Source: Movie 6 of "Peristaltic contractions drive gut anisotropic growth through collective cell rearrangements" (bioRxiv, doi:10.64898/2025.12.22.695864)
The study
The authors use the caecum, a straight paired gut tube of the chicken embryo, to ask whether gut movements and cell proliferation play a part in how the gut lengthens. They culture short pieces of caecum with different drugs and compare movement and growth.

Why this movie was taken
It is one of three matching movies of cultured fragments (DMSO control, nifedipine, aphidicolin). Here a single fragment ("P2", the second most proximal of eight pieces cut from the caecum) from an embryonic day 10 (E10) embryo is cultured with nifedipine, an L-type calcium channel inhibitor (30 µM). Single greyscale panel, seen from above through a stereomicroscope under low light; the fragment is the bright object on black. No fluorescent marker is described for this movie; in such movies the authors score movement from changes in fragment brightness. Images every 1 s; printed clock runs from 00 min 00 s to 09 min 37 s in the last usable frame. No scale bar; fragment orientation along the gut axis is not labelled.

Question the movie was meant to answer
What contractile movement, if any, does an E10 caecum fragment show in nifedipine?

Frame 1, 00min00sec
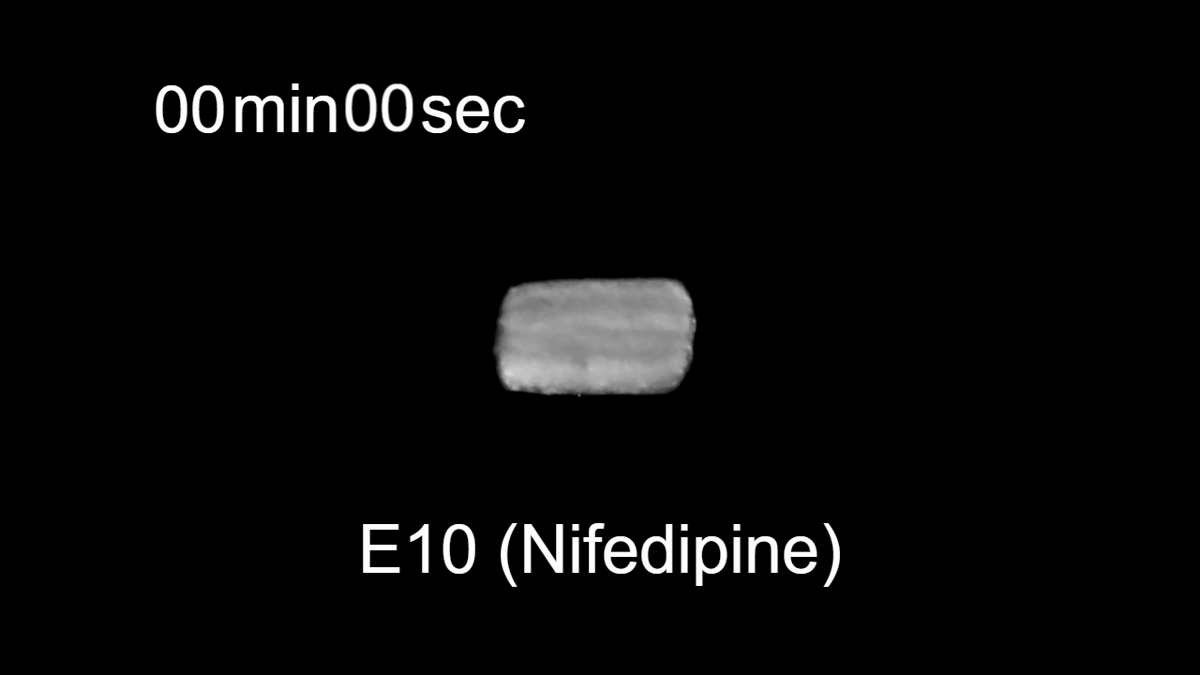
This is a short length of embryonic caecum, a living tube whose epithelium lines a narrow lumen and is wrapped in mesenchyme containing young circular smooth muscle. Enteric neural crest cells should also be present by E10, but in other work on chick gut, movements at about this age are mainly myogenic and persist without neural input. Smooth muscle cells depolarise, L-type channels open, calcium enters and activates myosin through calmodulin and myosin light-chain kinase. Electrical coupling spreads this excitation between cells, so a ring of muscle narrows and the constriction travels along the tube. Nifedipine blocks the calcium entry step, so the experiment asks whether an isolated piece can still contract without it.

At this moment the fragment appears relaxed: its side walls run nearly parallel, with no ring-like indentation, and it keeps a compact tubular form with slightly rounded cut ends. The lengthwise paler and darker bands, in unlabelled tissue seen by its brightness, probably reflect wall thickness, the lumen or epithelial folds. A smooth outline fits blocked contraction, but an untreated gut between waves could look the same. This frame is therefore the resting reference, and only later frames can show whether the muscle is silent.

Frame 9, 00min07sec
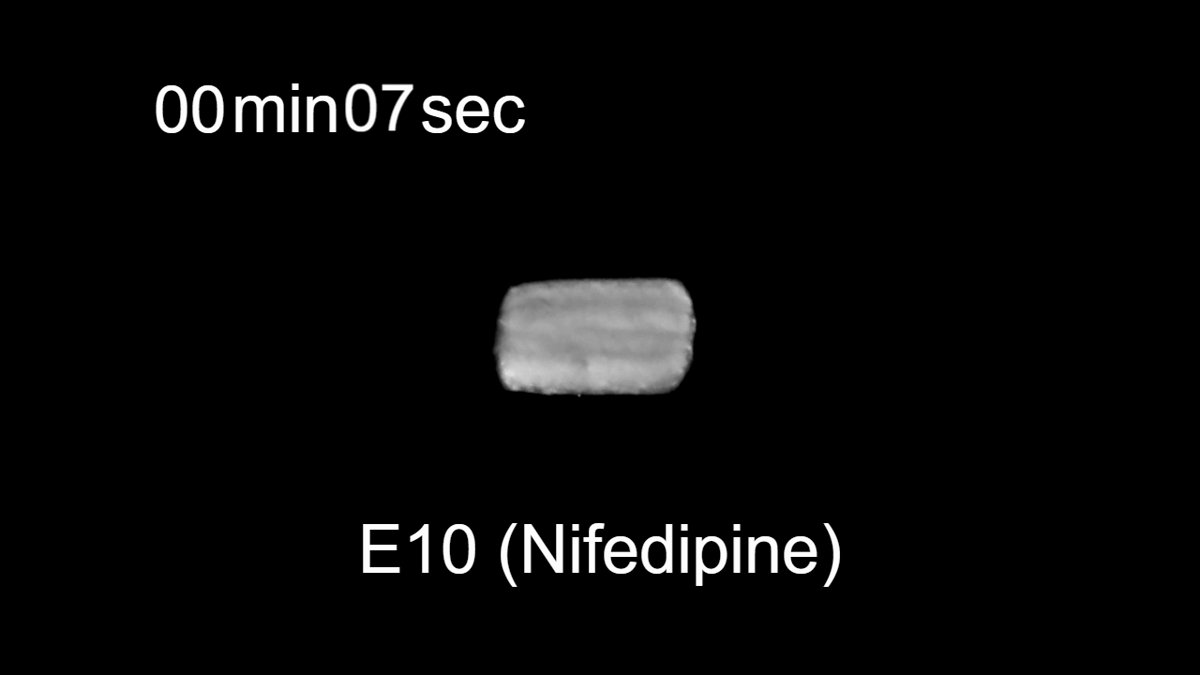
The circular muscle stays mechanically quiet over these seven seconds: neither side wall draws inward, the cut ends keep their positions, and no constriction starts or travels along the tube. The whole fragment brightens by about 4%, evenly from end to end and wall to wall. That evenness points to lighting or exposure rather than muscle, and it matters because movement is scored from brightness: in the matching DMSO fragment, a contraction changes brightness as a band that sweeps along the tube while the wall narrows.

The quiet fits nifedipine keeping L-type channels closed, so that too little calcium enters to drive myosin. The wall's passive stiffness, from its mesenchyme and matrix, would be enough to hold the tube's shape. Pacemaker depolarisations could still be occurring without force, but this movie cannot report voltage or calcium.

The interval is too short to settle the matter. The DMSO fragment rests for one to nearly three minutes between contractions, so an untreated piece could also be still for this long.

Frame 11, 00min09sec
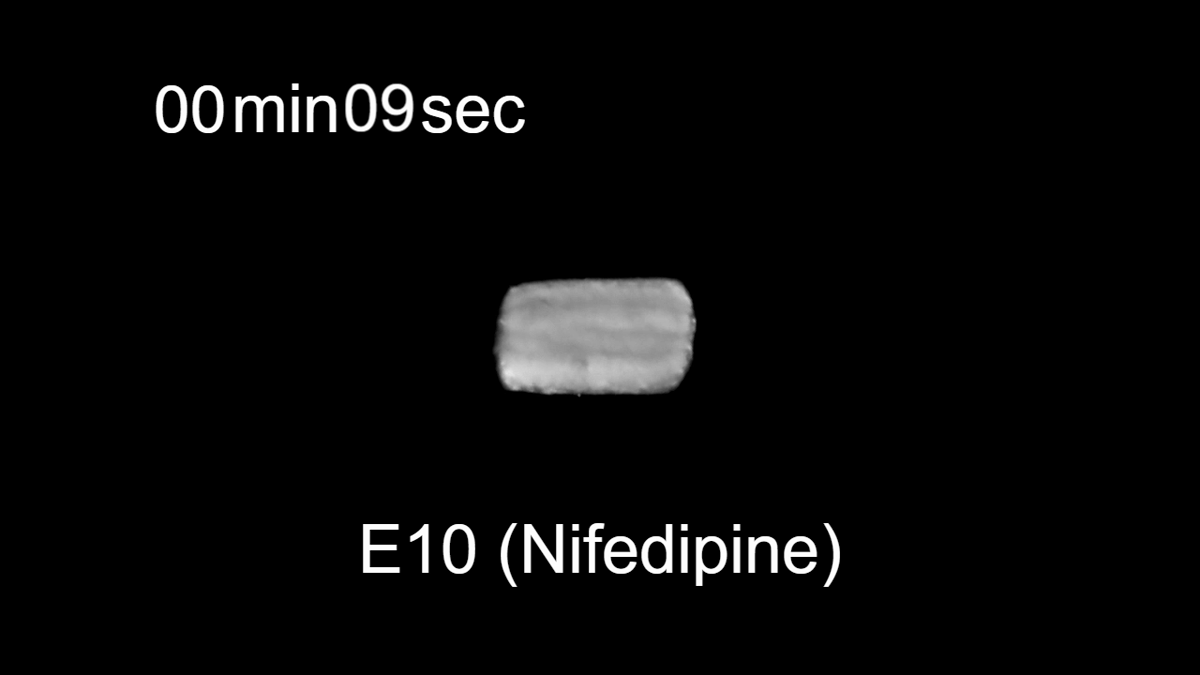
The caecal muscle remains at rest over these two seconds: the fragment keeps its width and length, and small surface landmarks, such as the notch in the paler band along one side wall, stay in place. These landmarks add to the outline evidence, because a local twitch too weak to indent the wall could still drag the surface tissue along or around the tube, and none is seen. A slight movement confined to the inner wall or lumen could still escape notice.

The fragment goes on brightening by another 2 to 3%, again evenly and without a front that moves along the tube, so this continues the change in lighting or exposure and is not evidence of a contraction.

Two more quiet seconds are compatible with L-type channel block but add little, as an untreated fragment could also be between contractions.

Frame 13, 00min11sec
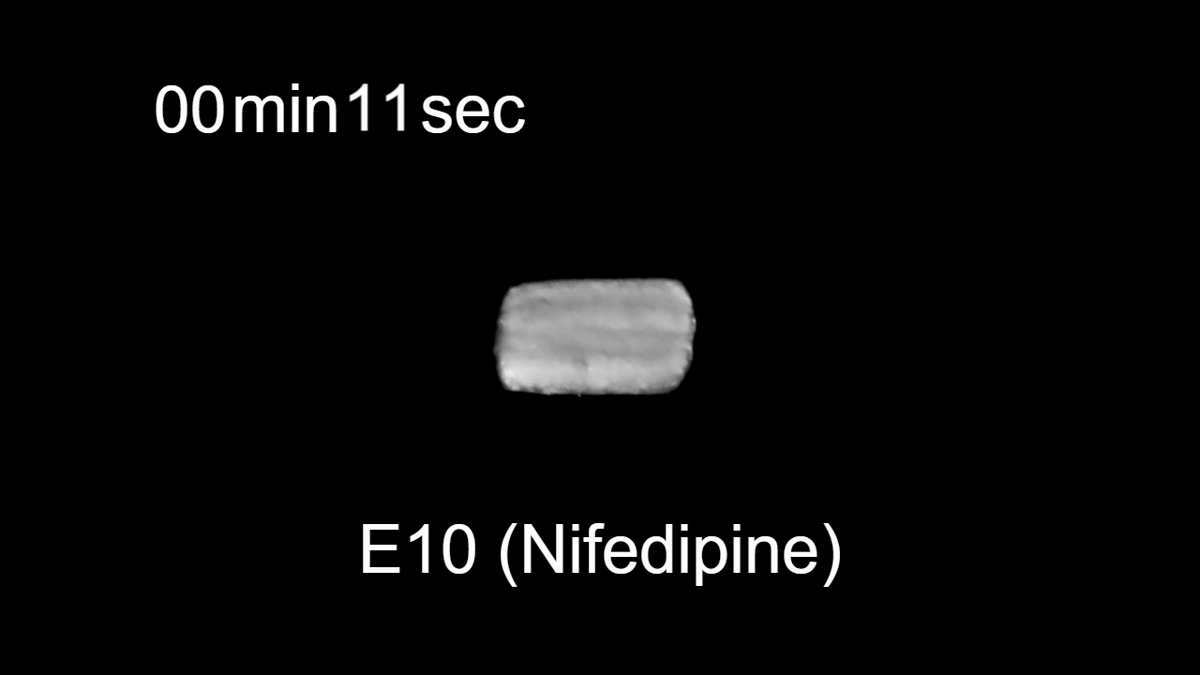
The circular muscle remains mechanically silent to 11 seconds: the tube keeps its width, its cut ends stay put, and the notch in the paler band along one side wall neither shifts nor closes. The fragment brightens by a further 2 to 3% and the lengthwise bands look slightly crisper, evenly and without anything moving along the tube. The total rise since the start, about 10%, is as large as the mean brightness change during a contraction in the matching DMSO fragment, so only the still outline shows that this is an imaging change and not muscle.

A contraction is unlikely to have been missed between these two frames. In the DMSO fragment each part of the wall stays narrowed for about 6 to 10 seconds, because myosin must first be phosphorylated and later dephosphorylated, so a ring starting here should still be visible. The muscle is therefore probably at rest throughout, as expected if nifedipine limits calcium entry, though eleven seconds could still fit within a normal pause between waves.

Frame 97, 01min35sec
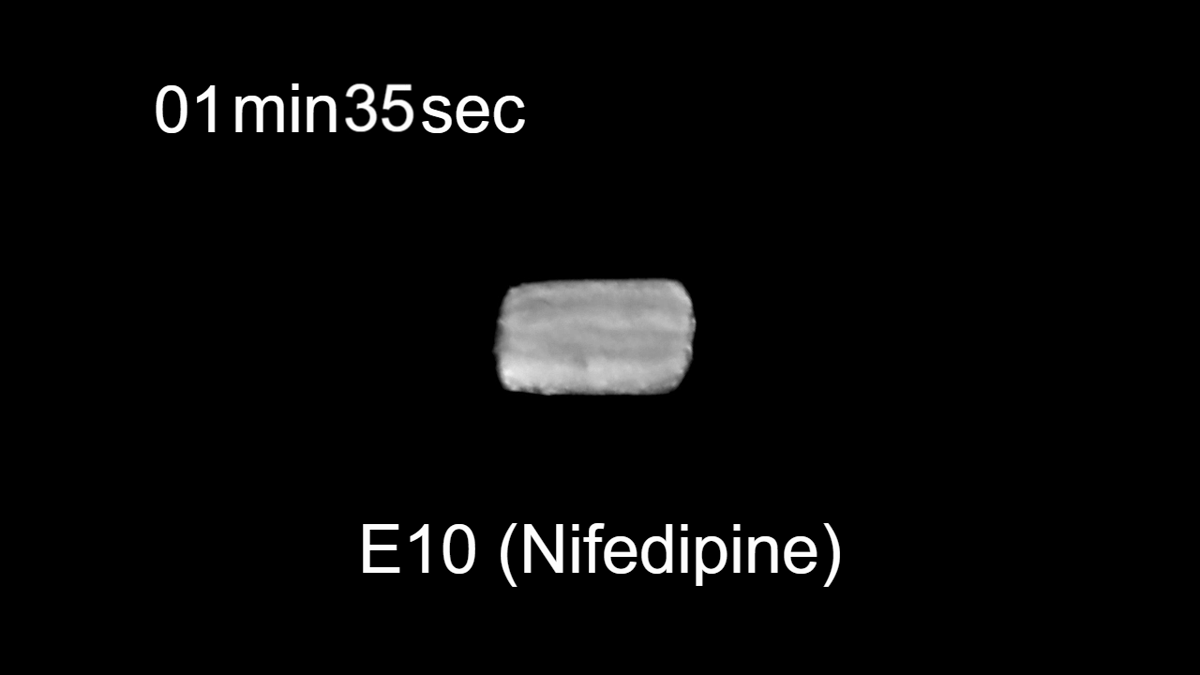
The circular muscle still shows no contraction at 1 min 35 s. Across these 84 seconds the tube keeps its width and length to within about half a percent, no ring indents its side walls, and the notch in the paler band stays in place. Slight changes in band contrast do not travel.

The quiet is not yet decisive. The matching DMSO fragment contracts about once every one to three minutes, so only one or two contractions would have been expected by now, and an untreated piece could have rested this long. When the DMSO muscle does contract, though, the tube narrows locally by 5 to 8% and becomes about a tenth longer, far more than any change here.

The fragment also shows no drift in muscle tone. In other work, blocking calcium channels in the E9 chick gut made it wider and shorter over an hour, probably as circular tone was lost [PMC5319669]. Neither happens here, so any such tone was either lost before recording or is being held steady, and passive mesenchyme and matrix could hold the shape on their own. Injury to this particular piece could also explain the silence. Growth would be too slow to show here.

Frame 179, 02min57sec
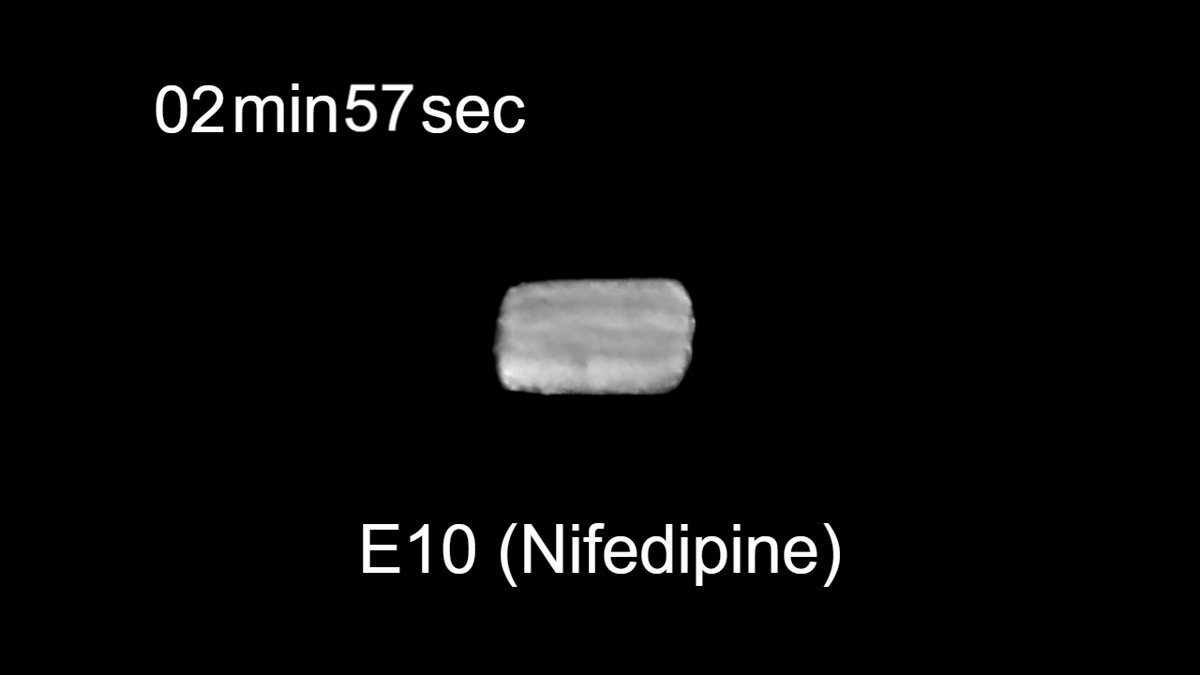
The circular muscle remains mechanically silent to nearly three minutes. Even at steps of 2 seconds, the tube keeps its width and length, no ring indents either side wall, and the notch in the paler band stays put. Small contrast changes in the lengthwise bands do not travel.

This quiet now outlasts the longest pause in the matching DMSO fragment, about 2 min 45 s, which strengthens the case for L-type channel block. It also suggests that other calcium routes, such as T-type channels or release from internal stores, are not producing a visible contraction here. A brief, fully reversed twitch is unlikely to have slipped through, because DMSO contractions hold the wall narrowed for several seconds. The lack of slow narrowing also argues against a gradual build-up of sustained contraction.

Steady residual tone and passive wall stiffness would look the same, so the movie cannot say which holds the tube's shape. Nor can one fragment rule out injury as the cause of the silence.

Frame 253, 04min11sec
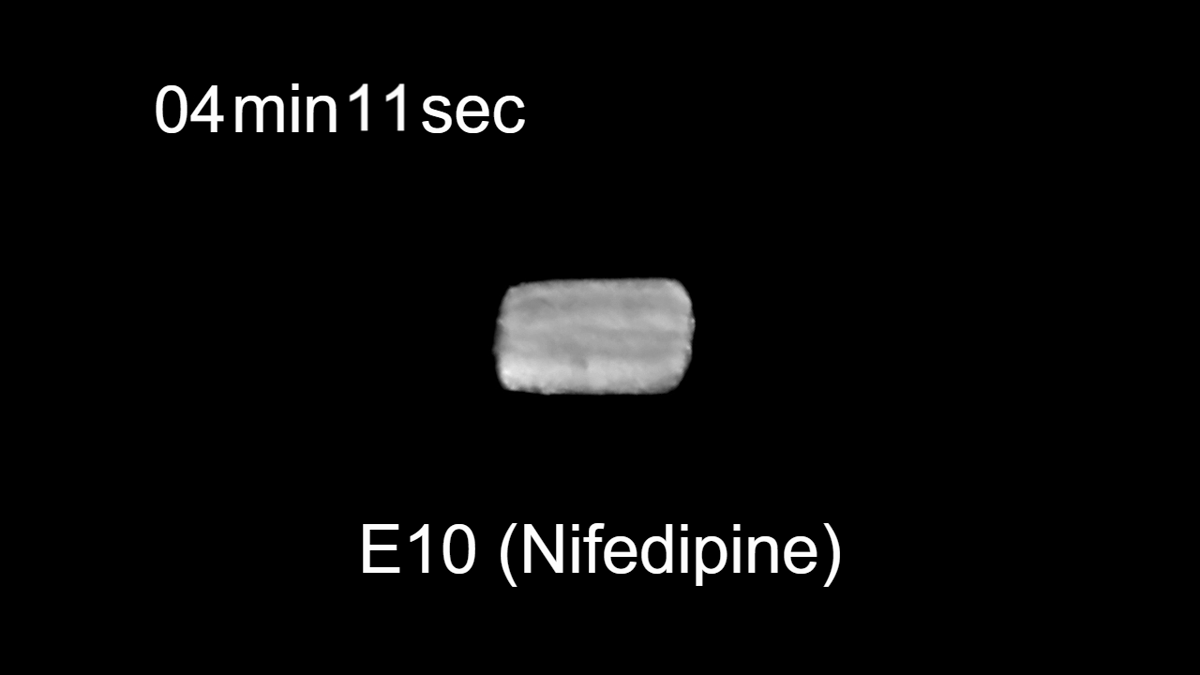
The circular muscle stays mechanically silent to just past four minutes. At steps of 2 seconds, the tube keeps its width and length, its cut ends hold their shape, and no ring indents the wall. The notch in the paler band neither moves nor changes visibly against the tissue beside it.

The steady quiet shows no sign of the muscle escaping the drug, as would be expected if nifedipine keeps L-type channels closed. It now exceeds the longest pauses in both companion fragments, about 2 min 45 s in DMSO and 4 min in aphidicolin, so it is becoming hard to read as a normal rest.

Silence alone does not show that the muscle is healthy and able to contract. The fragment neither swells nor frays, which argues against gross breakdown, but injured muscle could look the same. Recovery after drug washout would test this directly. In other work, contractile organoids from chick hindgut muscle stopped in nifedipine and at least partly resumed after washout [PMC12373395].

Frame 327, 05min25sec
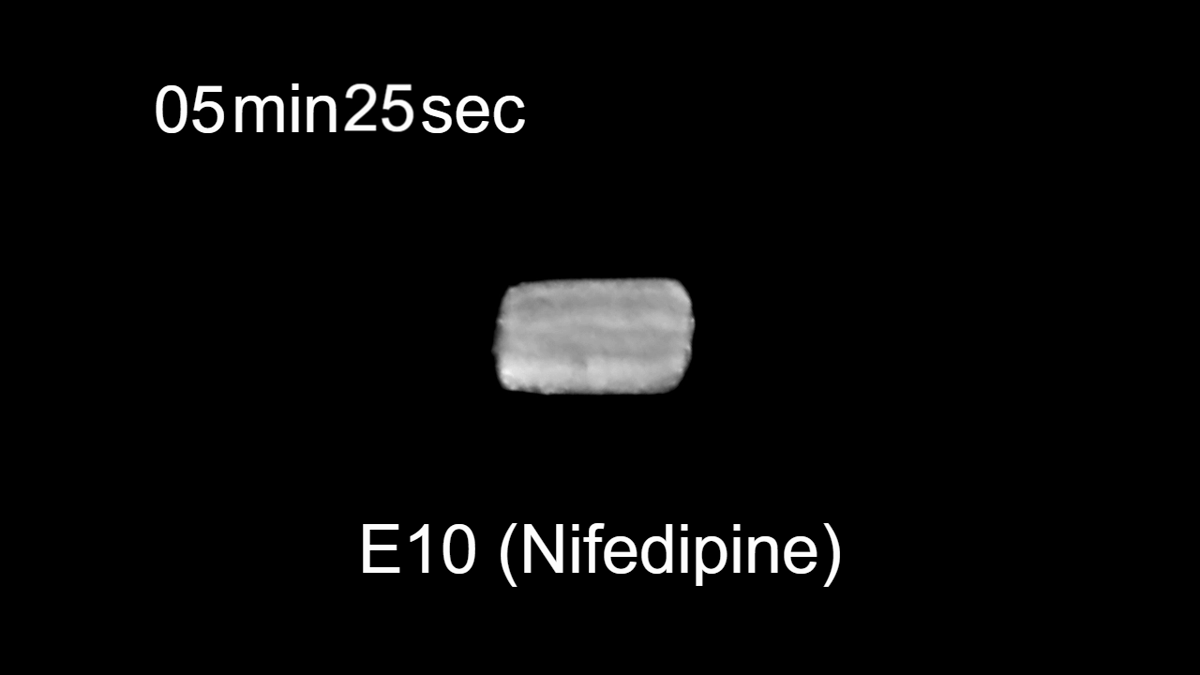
The circular muscle remains mechanically silent to 5 min 25 s: at steps of 2 seconds no ring indents the wall, the tube keeps its width and length, and the notch in the paler band stays in place. The matching DMSO fragment contracts three times in the same span of its own recording.

Steady width and steady length are one piece of evidence here, because a circular muscle contraction changes both. In the DMSO fragment the ring squeezes the tube narrower and the whole piece becomes about a tenth longer for several seconds, as expected when soft tissue of nearly constant volume is squeezed from the sides. A nifedipine fragment that contracted should therefore lengthen, and this one does not. Longitudinal muscle would shorten the tube instead, but in other chick gut regions that layer is first seen at about E12.5 [PMC12680748], so it is probably absent or immature at E10.

The lack of any squeeze and stretch fits L-type channels staying closed, although muscle that is silent for another reason would look the same.

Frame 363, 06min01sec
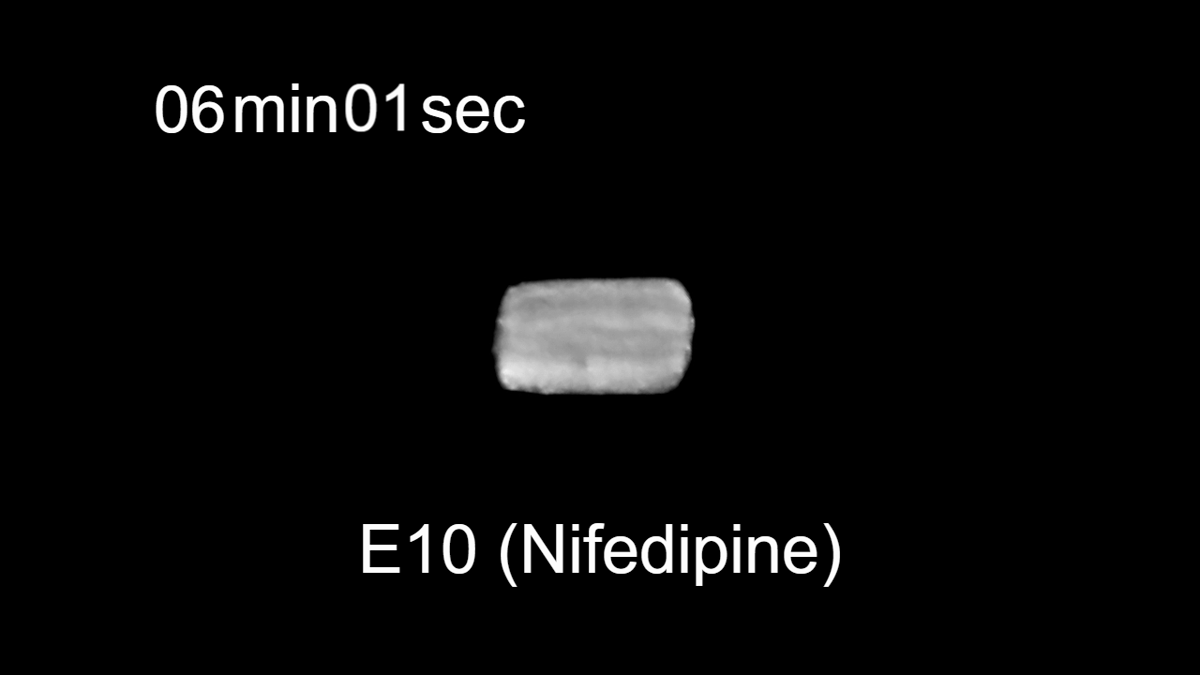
The circular muscle remains mechanically silent to 6 min 01 s: at moments 2 to 6 seconds apart, no ring indents the side walls, the tube keeps its width, and the notch in the paler band stays in place. This close spacing makes a missed wave unlikely, because in the matching DMSO fragment each contraction and relaxation takes several seconds. Only a faster or very weak twitch could have gone unseen.

The silence still fits too little calcium entering the muscle to activate myosin. The dose leaves a margin: 1 µM nifedipine stopped contractions in chick hindgut muscle organoids [PMC12373395], and 10 µM abolished calcium waves and motility in embryonic mouse gut [PMC11458798]. Nifedipine is light-sensitive, but at 30 µM some of it could be lost under the low light without waves returning. Such a high dose may also partly inhibit other channels, including T-type, so the quiet cannot by itself be assigned to L-type channels alone.

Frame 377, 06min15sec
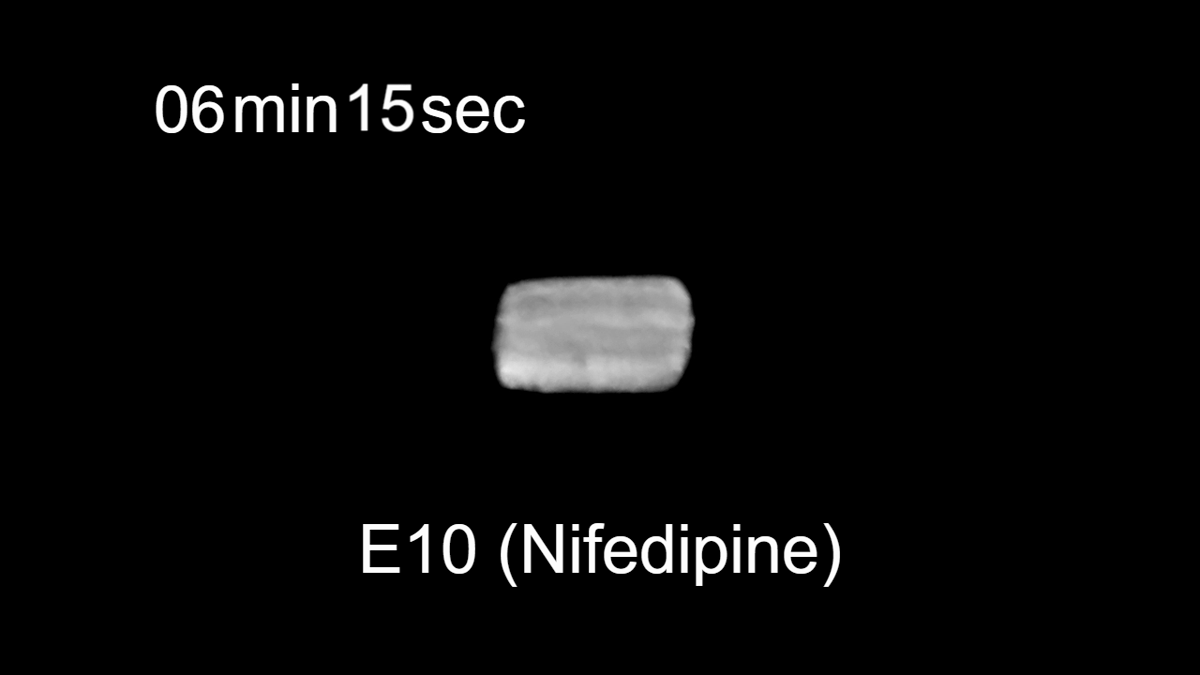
The circular muscle still shows no contraction to 6 min 15 s. At moments 2 to 4 seconds apart, neither side wall draws inward and the tube keeps its width. Between the last two moments the whole fragment shifts very slightly sideways and looks a little softer. Both side walls and the notch in the paler band move together, so this is probably a small displacement or refocus of the whole piece, although it could register as movement in a brightness-based score. A contracting ring would instead bring opposite walls toward each other.

In other work on embryonic chick gut, contractions last several seconds, so a wall-indenting wave is unlikely to have been missed here. The quiet remains consistent with too little calcium entry to activate myosin, but it adds no new evidence about which channels are blocked or whether the muscle could still contract without the drug.

